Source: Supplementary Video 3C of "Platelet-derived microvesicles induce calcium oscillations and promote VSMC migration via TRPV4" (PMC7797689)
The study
The authors collect microvesicles released by collagen I-activated rat platelets (PMVs), add them to cultured vascular smooth muscle cells (VSMCs) from rat thoracic aorta, and test what they do to cytoplasmic calcium and cell migration, and where any calcium would come from.

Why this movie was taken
The supplement's list gives it as the DMSO solvent condition, filmed before and after PMV addition, for comparison with calcium-free medium and 2-APB (an IP3 receptor blocker). The letter-to-condition match rests on that list; no label is visible in the frames shown. One cell is shown on black, in a single panel. It expresses a FRET calcium biosensor (ECFP/YPet). Colour is the FRET/ECFP emission ratio: hot colours mean higher calcium, cold colours lower. Cells were serum-starved for 6 h and preincubated with the reagent for 20 min. The methods give 30 s between images; the file has 89 frames, about 78 distinct. No clock, scale bar or mark of PMV addition is visible in the frames shown.

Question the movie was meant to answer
Does the calcium signal in a solvent-treated VSMC change over time when PMVs are added, and if so, how and where in the cell?

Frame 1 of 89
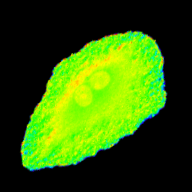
This vascular smooth muscle cell appears to be near resting calcium, with the sensor ratio mid-range across most of its broad, spread body and no wave or hot spot dominating. Such a cell normally holds cytosolic calcium near 100 nM by pumping it out across the plasma membrane and into the sarcoplasmic reticulum. Calcium can rise through plasma membrane channels or through IP3 receptors on the reticulum, and can then drive contraction and motility through calmodulin.

The experiment asks whether microvesicles from collagen-activated platelets, which can carry agonists and lipids, trigger such a rise. DMSO should leave both routes available, making this the reference for calcium-free medium and 2-APB. The first frame is presumably before addition, though nothing marks it.

Two rounded bodies lie side by side near the centre, probably two nuclei, as is common in cultured smooth muscle. Their ratio is slightly above that of the adjacent perinuclear cytoplasm, and a band along one flank of them is higher still. These differences could reflect local calcium, or sensor environment and optics, so one frame cannot separate them. The speckled thin periphery and extreme rim values are probably ratio noise and channel misalignment where sensor signal is weak, not calcium microdomains.

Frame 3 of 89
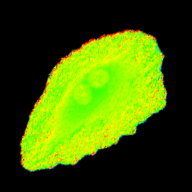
The cell shows no clear whole-cell calcium rise yet; instead the sensor ratio is redistributed. Little changes in the first 30 s except that the high band flanking the nuclei weakens. In the next step the thin periphery moves from below to slightly above the central ratio, while both nuclei and the cytoplasm around them dip a little.

Calcium entering across the plasma membrane could raise the edge first, since the periphery has much membrane around little cytoplasm. But free calcium usually evens out within seconds, so an edge rise with a falling centre 30 s later would require sustained local entry and strong removal inside. A small change in focus or background probably explains it better, because the dimmest regions shift most and the extreme rim is high along one flank and low along much of the other.

The outline is nearly unchanged, so there is no sign of contraction. If PMVs were added here, only a persistent change in later frames would identify a response.

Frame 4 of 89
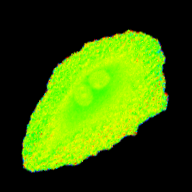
The smooth muscle cell still holds its calcium near the starting level, and the edge signal that might have suggested entry across the plasma membrane has not lasted. Over these 30 s the continuous high rim along one flank breaks up into scattered high and low pixels, and the thin cytoplasm behind it drops slightly. Both nuclei and the low-ratio zone beside them barely change.

If channels had opened along that flank, calcium should have spread inward, or an IP3-driven release should have followed as a wave through the centre, and neither appears. A brief influx cleared by the pumps between images cannot be ruled out. But the nuclei and most of the outline shift slightly in the same direction, so movement between the two emission images probably produced the one-sided rim.

That shared shift also argues against reading the small inward step of this flank as contraction. So far there is no persistent response to microvesicles, if they are present yet.

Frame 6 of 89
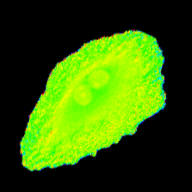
The smooth muscle cell still shows no calcium transient. Over this minute the centre-to-edge pattern seen earlier reverses: both nuclei, the band flanking them and, slightly, the low zone beside them edge upward, while the thin margins fall, most clearly at the blunt end and along the outer flank of the narrow end.

A small IP3-driven release from perinuclear reticulum could lift the centre. However, it would not explain a falling edge, since released calcium should spread outward and raise it too. Because the centre and margin again move in opposite directions, and the thinnest cytoplasm changes most, a change in focus or background remains the likelier cause.

The nuclei and both ends shift together by a small amount, so the cell or stage has probably drifted, and neither contraction nor directed migration is evident. A real response to microvesicles should lift nuclei, cytoplasm and margins together, and that has not happened.

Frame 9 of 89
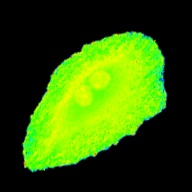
The smooth muscle cell still shows no calcium transient, but the centre-to-edge contrast is slowly growing. Over these 90 s both nuclei and the band flanking them edge up, while the margin along the outer flank and at the blunt end falls. A slow perinuclear release is possible. However, free calcium should spread outward well within this time, so a falling edge fits better with continued drift in focus or background.

The brighter foci inside the nuclei keep their places as the nuclei shift, so they are probably fixed structures such as nucleoli, not brief calcium puffs.

The outer flank and the adjoining side of the narrow end draw inward slightly more than the nuclei shift, leaving a small notch, and a short projection on the opposite margin is mostly lost. This is probably ordinary local edge retraction, though fading sensor signal in thin cytoplasm could trim the outline too. The cell has not contracted as a whole, and no microvesicle response is evident.

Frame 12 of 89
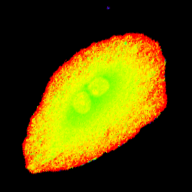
The muscle cell's sensor ratio rises sharply between two consecutive images, possibly the first response to microvesicles. Companion recordings from this study also step up at frames 10-12, so PMVs were probably added about here. The ratio first dips across the whole cell, most in the last image before the step, then climbs everywhere but very unevenly. The thin margin goes from lowest to highest, the nuclei end only about where they were in frame 9, and the cytoplasm beside them stays low.

Entry through plasma membrane channels or release from peripheral reticulum could favour the margin. But in the companion cells that respond strongly the nuclei rise clearly too, as expected when free calcium crosses the nuclear pores, and here they do not. Added fluorescence, or a background or focus change, would distort thin, dim cytoplasm most, and a speck outside the cell becomes visible in the same image.

The nuclei, almost still until now, shift about a quarter of their length toward the narrow end relative to the outline, the flanking band disappears and the outline smooths. So much change in 30 s suggests a disturbance, such as addition, or that these two images were not recorded in succession.

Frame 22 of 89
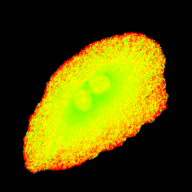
The smooth muscle cell's raised margin ratio lasts about four minutes, fluctuating without a clear spike, then drops part way at frame 21 and barely recovers in the next image. That persistence makes a one-image glitch unlikely and is compatible with a sustained calcium response, perhaps continued plasma membrane entry into thin, membrane-rich cytoplasm.

However, calcium crosses nuclear pores freely, yet both nuclei change only slightly and the low-ratio zone beside them stays low. No wave travels inward, so there is little sign of large IP3-driven release. The speck outside the cell stays in one place while the margin is high and disappears when the margin weakens. Something outside the cell cannot report its cytosolic calcium, so a background, gain or focus change that affects both is a strong alternative.

Streaks appeared briefly in the thin cytoplasm, perhaps aligned with stress fibres, but misalignment between emission images could produce them too.

The flank facing the low-ratio zone becomes scalloped and slightly retracted, while the nuclei move back toward the blunt end relative to the outline. This is probably modest internal and edge remodelling, not whole-cell contraction or migration.

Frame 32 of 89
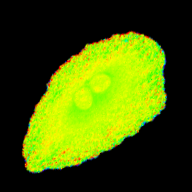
The smooth muscle cell loses its raised margin ratio abruptly, which weakens the case for sustained calcium entry. The edge first climbs back, then, between two consecutive images, the whole periphery drops below the central cytoplasm, while both nuclei and the low-ratio zone beside them hardly change.

Pumps can clear calcium that fast, but clearance should return the margin toward the central level, not below it. It should also lower the nuclei if they had shared the rise. The nuclei step back toward the blunt end in the same image, to a place between where they sat before the margin first jumped and where they sat after. These lower-ratio images may therefore have been recorded before the high-margin ones and placed after them; if so, the collapse is not an event in the cell. A step in focus or background is the other explanation.

The margin then climbs for about 2.5 min and partly falls again, while the nuclei drift slowly toward the narrow end. Streaks reappear parallel to the long axis, probably stress-fibre texture, as one flank's rim turns high and the opposite low, suggesting misaligned emission images. The scalloped flank persists with only small edge changes, and the cell neither contracts nor migrates. No convincing microvesicle response is evident yet.

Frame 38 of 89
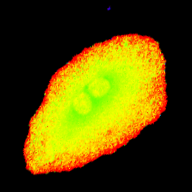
The smooth muscle cell undergoes a second abrupt rise in margin ratio, possibly calcium entering thin, membrane-rich cytoplasm. After a brief one-sided change, the edge recovers gradually for about two minutes, then the whole periphery jumps in one image. The next shows a partial fall inside the margin, while the outermost rim stays high.

Both nuclei do not rise with the jump and dip afterward, and the low-ratio zone beside them does not rise. A large IP3-driven release should include this region, so only peripheral entry with strong clearance would fit. The image before the jump closely resembles frames 21 to 24 in nuclear position, outline and texture. If those images belong between, the jump becomes a slow climb, and the two jumps are one rise shown out of order, not a slow calcium oscillation. The fixed speck outside the cell reappears with the jump in its old place, so it is not newly added material, and a background, gain or focus change remains likely.

The nuclei move toward the narrow end more than the cell ends do, and the scalloped flank smooths and extends slightly. This is probably local remodelling, although a brighter edge could widen the outline; the cell has not contracted.

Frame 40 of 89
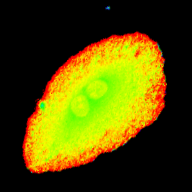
The smooth muscle cell keeps its high margin ratio, but the rise still does not spread inward. Frame 39 repeats frame 38, so this is a single step. Both nuclei dip slightly and the low-ratio zone beside them broadens toward the cell ends. Falling central calcium beside a raised edge would need continued peripheral entry and strong clearance, so a focus or background change still explains the pattern better than a microvesicle response.

A compact low-ratio spot appears just inside the outer flank, with scattered high-ratio fragments beyond the edge. It is unlikely to be a calcium sink, because calcium diffusing from the surrounding cytoplasm would quickly fill it. More probably a particle lies on or over the cell, adding signal mainly in the ECFP channel or moving between the two emission images; PMV clumps or debris are both possible. It was nowhere in view one image earlier.

The spot triggers no local calcium wave in this image. The nuclei shift about a seventh of their length toward the narrow end, a large step for 30 s compared with their usual drift, so images may be missing or out of order here. The cell neither contracts nor clearly migrates.

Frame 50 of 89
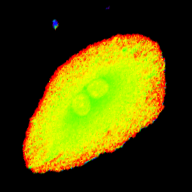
The smooth muscle cell still shows no sustained, inward-spreading calcium response. Its margin ratio stays above the centre but rises and falls between images, ending slightly lower on balance. Midway, both nuclei lift slightly with the margin and the low-ratio zone narrows for about a minute, as a small cytosolic rise would predict. However, the lift begins in the same image in which the nuclei step back toward the blunt end, and streaks appear in the thin cytoplasm. A change of focus or alignment, or a break in the image order, explains that combination at least as well as calcium.

The low-ratio spot moves inward from the flank, blurs and disappears within about two minutes, leaving no wave. It probably drifted over the cell and out of focus. A particle later enters the surrounding medium and moves toward the cell, so material is floating, though its identity is unknown.

The flank smooths where the spot was. After the step the nuclei resume a slow drift toward the narrow end, and the cell neither contracts nor migrates.

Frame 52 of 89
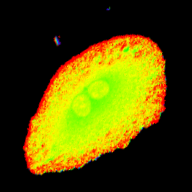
The smooth muscle cell again shows a small margin fluctuation, not a calcium transient. Its edge ratio dips over 30 s, then rises above its starting level along both flanks and around the blunt end, with a coarser, patchy texture. The nuclei barely brighten and the low-ratio zone beside them stays low, so a large IP3-driven release is unlikely. Weak, patchy entry through the plasma membrane remains possible, but the nuclei also look crisper in the last image, so a focus change probably contributes.

The floating particle turns as it nears the outer flank, and its high and low edges change sides, as movement between the two emission images would produce. About half a nucleus long, it is too big for a single microvesicle; a clump or debris is more likely. It has not touched the cell.

The cell and nuclei shift together slightly, while the opposite flank regains shallow bulges and a notch, suggesting modest local edge remodelling without contraction.

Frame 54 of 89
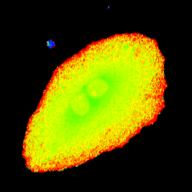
The smooth muscle cell loses part of its raised margin ratio, and the loss again does not look like cytosolic calcium being cleared. Little changes in the first 30 s. In the next step the thin cytoplasm along the outer flank and around the blunt end falls toward the central level, and the patchy texture there evens out. Both nuclei dip slightly, which a small fall in calcium could explain. But the rim of the opposite flank becomes more continuously high, and the nuclear outlines soften. A change in focus or in alignment of the emission images therefore explains the whole pattern better, and it makes the patchy entry I considered in the last note less likely.

The particle turns from a rod into a rounder, mostly low-ratio body and drifts toward the narrow end without touching the cell, so no local response can be tied to it.

The nuclei and most of the outline shift together slightly, while the scalloped flank smooths again. This fits drift with minor edge remodelling rather than contraction.

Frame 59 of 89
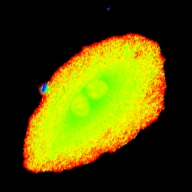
The smooth muscle cell meets the floating particle without a visible calcium response. The particle travels along the outer flank, overlaps the thin margin near the nuclei, and within the next 30 s moves about its own length farther toward the narrow end. It is therefore probably sliding along or passing over the edge rather than firmly bound. Local channel opening should raise the cytoplasm behind the contact and spread inward, and IP3-driven release should reach the nuclei, but neither happens. A brief local rise could be missed between images, and one unidentified clump is a poor test of microvesicles dissolved through the medium.

The margin ratio stays above the centre. Its brief strengthening along the opposite flank fades again, while the nuclei and low-ratio zone end almost unchanged, so this remains fluctuation, not a transient.

The bump and dent at the contact largely come from the particle overlapping the edge. Shallow bulges elsewhere suggest minor remodelling, with no contraction or migration.

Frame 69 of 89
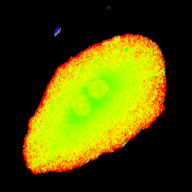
The smooth muscle cell still shows no calcium transient as the particle finishes its passage along the edge. The particle slides about another two to three lengths along the outer flank toward the narrow end over 90 s, appears over the thin cytoplasm, and is absent from the next image. The margin behind it shows no local rise. The dent at the contact also disappears, so it came mainly from overlap, not from the cell gripping or engulfing the particle.

When the particle vanishes, the nuclei step back toward the blunt end and rise slightly with the margin, so this may be a break in the image order, not the end of one continuous passage.

The last five images, with a particle entering the medium, exactly repeat frames 47 to 51. They show the same particle again, not a second one, and add no time to the cell's record. The margin ratio stays above the centre in the new images, while streaks along the long axis come and go and the nuclei barely change, which fits stress-fibre texture or alignment better than influx or IP3-driven release. The cell neither contracts nor migrates.

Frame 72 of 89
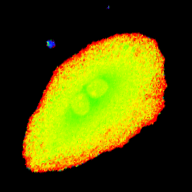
The smooth muscle cell undergoes nothing new here: these images exactly repeat frames 51 to 54. The brief rise in ratio between the outer flank and the nuclei, its fading, and the tumbling particle are the same small fluctuation already described, so they are not evidence of a recurring calcium signal.

Seen again, the rise still does not look like a cytosolic transient. Brief entry through the plasma membrane, pumped out again, would fit its timing, but neither nucleus clearly rises and the low-ratio zone stays low. The margin also turns streaky and the nuclear outlines sharpen at the same moment, so a change in focus or alignment probably contributes. The particle does not touch the cell, so the rise cannot be tied to contact.

The small low-ratio spot near the blunt end fades with the texture but lies where it did in many earlier images, supporting a fixed structure or debris, not calcium. The nuclei barely shift, and no contraction or migration can be read from a repeat.

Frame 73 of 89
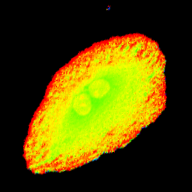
The smooth muscle cell does not respond again here: the image is an exact repeat of frame 45 and follows a repeat of frame 54. The apparent rise over the cytoplasm between the outer flank and the nuclei, the slight lift of both nuclei and the loss of the floating particle all come from that jump between two earlier moments. They cannot be read as repeated plasma membrane entry or a slow calcium oscillation, and the particle did not leave in 30 s.

Frame 45 itself shows streaks at both ends, a continuously high outer rim and low-ratio stretches along the opposite rim, with sharp nuclear foci. That combination points to focus or alignment more than to calcium, and the low-ratio zone beside the nuclei stays low, so there is no sign of a large IP3-driven release.

The nuclei's step toward the blunt end is likewise the difference between the two moments, not a movement made by the cell now.

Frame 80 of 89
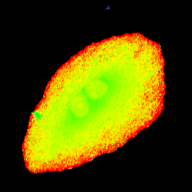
The smooth muscle cell adds only three new images here (frames 75 to 77), and in them its ratio drifts down slightly without a calcium transient. The margin stays well above the centre and falls a little, both nuclei dip slightly, and the low-ratio zone shows no lasting fall. Slow clearance of a small calcium rise could look like this, but so could a small change in focus, since the change is close to the usual variation between images.

The image before them repeats frame 46, and the three after them repeat frames 60 to 62. The particle at the outer flank is therefore the passage already seen, not another arrival, and it gives no second test of contact-triggered entry or IP3-driven release.

The new images resemble frames 38 and 44 to 46 most closely, in texture and in nuclear position, so they may come from that earlier period. The later shift of the nuclei toward the narrow end is the jump back to frames 60 to 62. In the new images the nuclei barely move, and the cell neither contracts nor migrates.

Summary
A vascular smooth muscle cell keeps cytosolic calcium low with pumps, and raises it by entry through plasma membrane channels or release from sarcoplasmic reticulum through IP3 receptors. Solvent should leave both routes open. This cell began with a mid-range sensor ratio, highest in a band beside its two nuclei. As the file plays, the margin ratio jumps at frame 12, where PMVs were probably added, collapses at frame 25, climbs, jumps again at frame 37 and then stays high. The file does not run as one continuous recording. Only 65 of its 89 images are distinct, about 32 min at 30 s each: frames 65 to 74 and 78 to 89 repeat frames from 40 to 62. Frames 12 to 24 also seem misplaced, because nuclear position, outline and texture put most of them between or beside frames 36 and 38. The nuclei and the low-ratio zone beside them changed little in ratio throughout. A floating particle passed along the outer flank without starting a local wave. The edge remodelled slightly, but the cell neither contracted nor migrated.

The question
Partly. The ratio does change: the whole margin ends well above its level in frames 1 and 9, while the nuclei end near where they started. Taken at face value, that is a sustained peripheral rise. If the inferred order is right, it is one rise over roughly 8 min followed by a plateau, not two jumps with a collapse between. It could be a response to PMVs by membrane entry. However, there is no inward wave or clear nuclear rise, whereas three companion recordings (2B, 3B, 4C) show the nuclei rising strongly at frames 10 to 13. A fixed speck outside the cell also becomes visible as the margin rises, which points to a background, gain or focus change. PMV addition is unmarked, and one cell cannot establish cause.

The source of any calcium cannot be read from this movie. In rat airway muscle cells with a similar ECFP/YPet sensor, the rise caused by PDGF, a different stimulus, needed both outside calcium and release from the reticulum, and 2-APB reduced it [PMC11048225]. Here the listed 2-APB movie (3B) shows a large whole-cell rise and this listed solvent movie does not, while the listed DMEM control (2B) responds more than the listed PMV movie (2A). The letters may not match the conditions, so the solvent label should be treated as uncertain.

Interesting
First, the margin changes almost independently of the nuclei. This could mean sustained entry confined near the membrane by strong clearance, but the speck outside the cell makes my confidence in calcium low. Raw ECFP and YPet intensities with time stamps, membrane- and nucleus-targeted sensors, and a mock addition would test it.

Second, both nuclei shift about a third of a nuclear length toward the narrow end relative to the outline (frame 9 against frame 40). Their sudden steps back and forth mostly vanish in the inferred order, leaving a slow, steady drift. The displacement is fairly certain; its cause is not. Cytoskeletal repositioning before polarization is one guess. Actin and microtubule labels with myosin or dynein inhibitors, with and without PMVs, would test it.

Third, the high band flanking the nuclei disappears while the low zone persists. Calcium stores, mitochondria or cell thickness could distinguish these regions. The loss of contrast is clear, but a calcium explanation is only a guess. Reticulum and mitochondrial markers, a calcium-insensitive sensor and confocal sections would separate these.

